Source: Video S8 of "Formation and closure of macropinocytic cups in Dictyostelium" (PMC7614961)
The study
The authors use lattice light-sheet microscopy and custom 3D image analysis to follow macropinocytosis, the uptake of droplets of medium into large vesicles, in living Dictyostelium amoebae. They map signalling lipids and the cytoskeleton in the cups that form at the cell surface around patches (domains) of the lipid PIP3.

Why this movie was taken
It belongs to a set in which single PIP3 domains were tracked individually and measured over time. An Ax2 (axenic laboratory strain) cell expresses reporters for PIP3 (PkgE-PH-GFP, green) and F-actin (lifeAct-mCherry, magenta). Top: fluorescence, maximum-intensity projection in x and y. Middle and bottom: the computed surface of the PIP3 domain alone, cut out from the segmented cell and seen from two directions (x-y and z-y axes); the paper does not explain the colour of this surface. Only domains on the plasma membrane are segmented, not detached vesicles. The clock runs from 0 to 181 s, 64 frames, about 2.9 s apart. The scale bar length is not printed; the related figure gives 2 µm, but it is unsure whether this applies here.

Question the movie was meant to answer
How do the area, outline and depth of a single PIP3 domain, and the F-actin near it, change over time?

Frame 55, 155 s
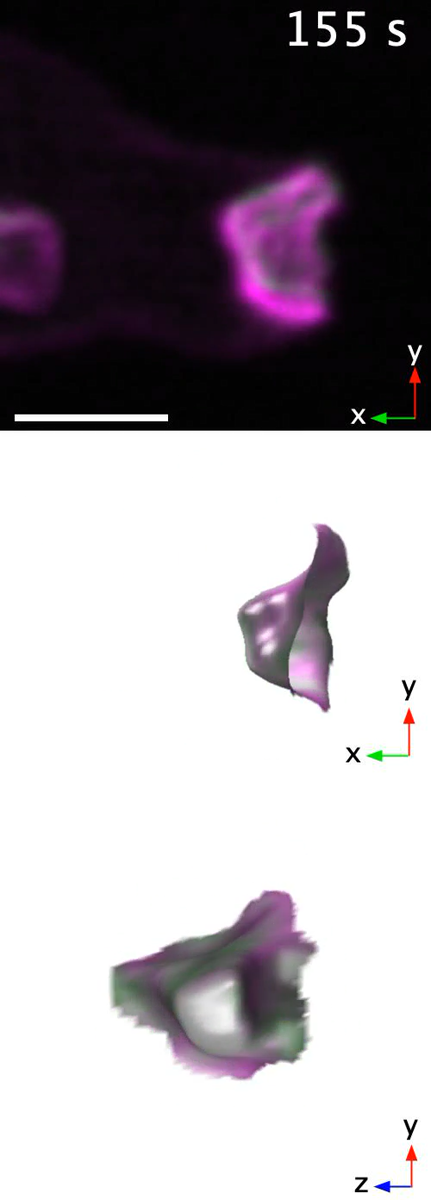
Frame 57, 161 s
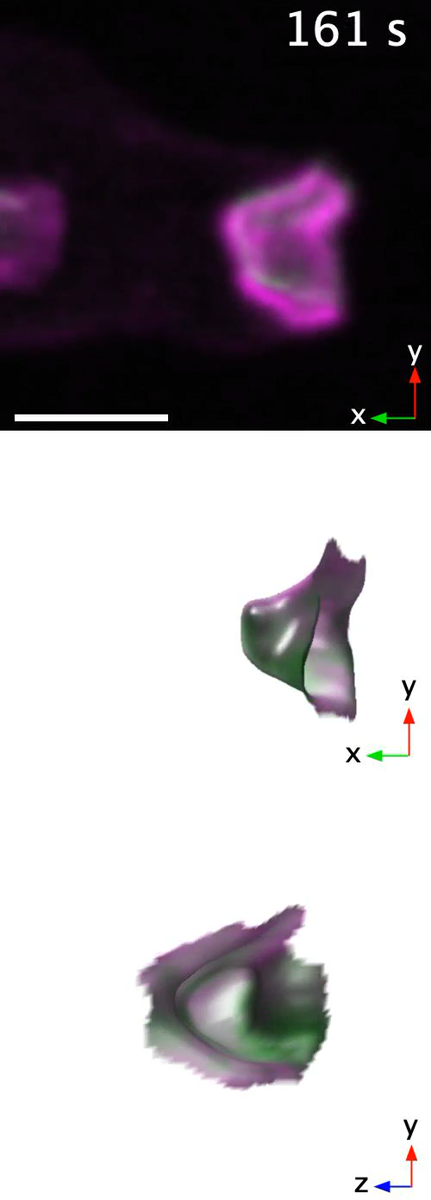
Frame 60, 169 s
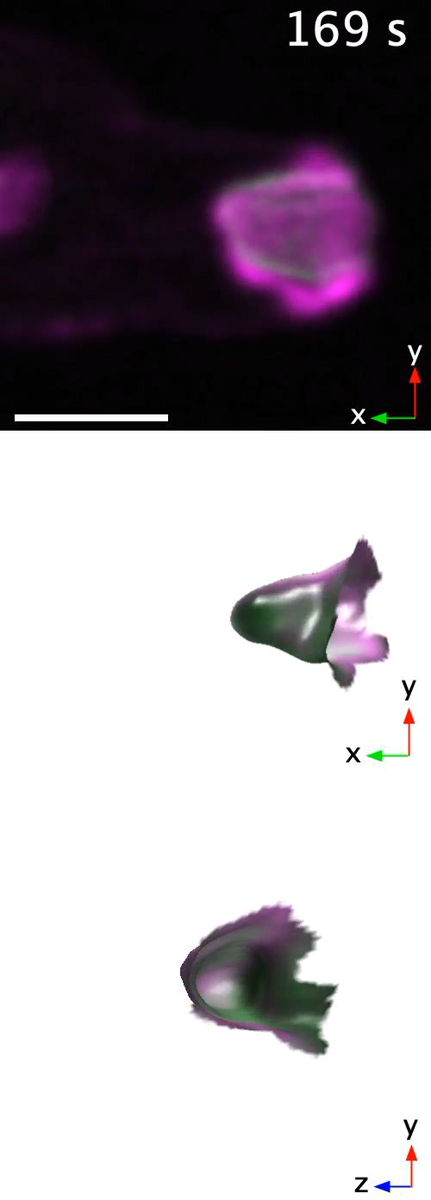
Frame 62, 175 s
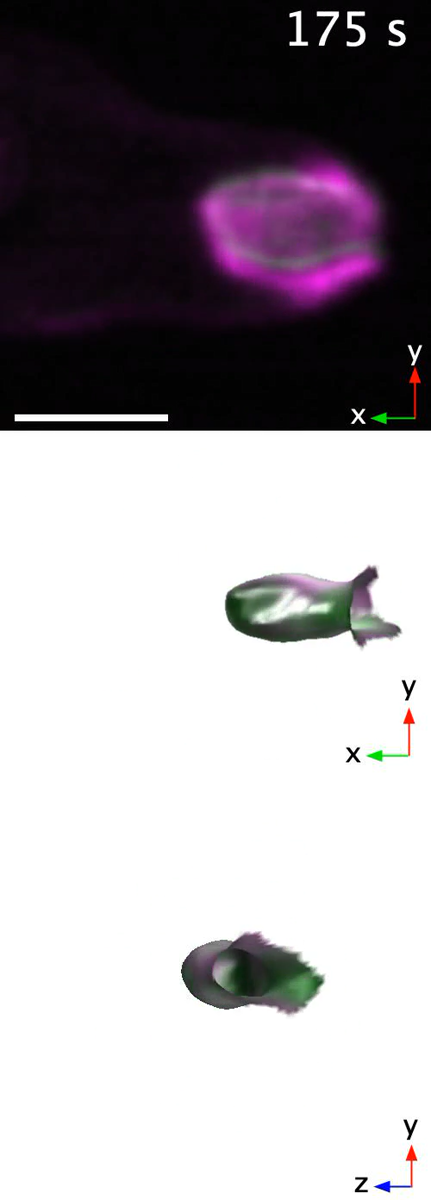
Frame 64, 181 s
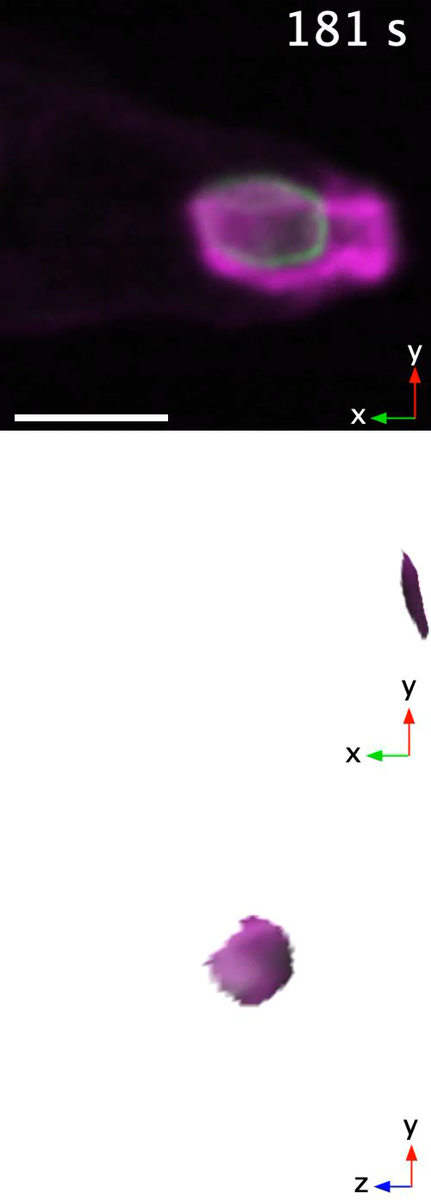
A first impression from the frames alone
A hollow F-actin sleeve without PIP3 remains where the cup neck was. Frames: at 175 s PIP3 lines both flanks toward the mouth. At 181 s a PIP3 ring has a blunt mouth end, and two F-actin prongs with a dimmer centre link it to a PIP3-poor F-actin cap. F-actin has thinned relative to PIP3 at the ring's mouth end but still backs the base. Known: base closure with recoil of the membrane from its scaffold is described in this species (PMC7616836). Inference: the sleeve could be a bare actin scaffold left by recoiling membrane, or it could still be lined by plasma membrane that has lost PIP3. The second case would place scission deep in the cell and leave a pit open to the medium. PIP3 alone cannot separate the two, so the recoil reading is less secure than it looks.

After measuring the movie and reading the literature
Actin scaffold outlasts membrane recoil at cup closure
When this amoeba's drinking cup seals, the lipid-marked lining of its neck snaps back to a closed vesicle within one frame while the actin around the neck stays, most likely the membrane detachment that the source paper already describes.

What cannot be tested comes first. The movie has no general membrane marker, no fluid dye, no z sections and no frame after 181 s. Whether the neck's membrane has truly left, whether its actin forms a tube, and how long it lasts are therefore inferred or open.

What is seen is one closure in one cell. A macropinocytic cup is a membrane bag lined by PIP3 and held by F-actin. At 178 s the PIP3 lining narrows to a neck. One frame later PIP3 is a closed blunt ring, its outer limit 45 pixels further back, while the F-actin front has moved forward 8. F-actin in the neck is unchanged, and PIP3 there drops by about 70-80% with an independent bleed-through factor; my first figure of 84% used a factor from the same frame. The drop in one step is robust, though its size depends on that factor. Two observations count against the first reader's wording: the dimmer centre between the actin prongs was already there at 178 s, when the neck was open, and 'remains' rests on a single frame.

The best explanation is delamination: as the cup seals, membrane under tension parts from its scaffold and recoils. I scored five other closures by eye, three in Video S7, selected by the authors to show this, and two in Video S3 from one cell; all five show PIP3 separating from F-actin that stays. In both S3 closures a second PIP3 line remains on the surface side of the F-actin. This supports recoil over an open pit, although no such line is clear in the fluorescence of the present cup. Other closures went unscored, so no frequency is claimed.

The rival, a neck still lined by PIP3-free plasma membrane, is not excluded. The segmentation drew the open neck at 178 s and only a shallow outer patch at 181 s, but it displays only PIP3-positive surface. I give the rival about 7%. A dim tether is also possible.

The finding is in the source paper. This cup is shown in Figure 5A,B up to this frame, and delamination at both lip and base closure is stated and illustrated in Figure 4. The nearest other paper opened, PMC7616836, repeats it. What is left is small: an estimated recoil of about 1.5 um within 2.9 s, which assumes a 5 um bar inferred from the published areas rather than the captioned 2 um, and one more example that the authors did not label.

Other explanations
1. Neck still lined by plasma membrane that lost PIP3: deep scission and an open pit (about 7%). For: not excluded without a membrane marker; the unchanged dim centre fits a lumen; the displayed surface shows only PIP3-positive membrane, so a PIP3-free wall might be left out. Against: neck drawn one frame earlier and only a shallow outer patch after; abrupt local PIP3 loss beside a brightening ring; surface-side PIP3 lines in sister closures.
2. A thin membrane tether through the neck, compatible with delamination (about 30%). For: tethers of 10 s or more are frequent, seen in Fig. S1E,G. Against: none seen in frame 64 above bleed-through.
3. Prongs are projected edges of folds or flaps, not a tube (about 35%). Concerns shape only; a single z section would decide and is not available.
4. Display, focus or registration artefact (<3%): base and lower flank stay registered, F-actin flat.

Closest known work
PMC7614961 (source, opened): same event type and interpretation, same cup in Fig. 5; what is left is only a recoil number for this cup. PMC7616836 (review, passages opened): 'often when cups close the membrane can be seen to abruptly detach and jump away from the F-actin scaffold'; that passage is not restricted to base closure, unlike the first reader's summary. PMC8355319 (macrophages, passages opened): uses a membrane marker alongside AktPH and describes sealing by ruffle collision; no bare actin neck in the passages read. Other search hits not opened.

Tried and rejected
Replaced the circular bleed-through factor with an independent one and varied it from 0.10 to 0.24: the abrupt step survives, its size does not stay at 84%. Moved the neck region with the F-actin front: step survives, but shows earlier gradual declines in both channels. Compared the dim centre before and after closure: it was already present. Looked for a tether and a surface PIP3 line in frame 64: none clear. S3 line scans gave no usable neck ratio because walls overlap. S2 and S4 looked at but not scored. Could not run: membrane marker, fluid dye, z sections, later frames.

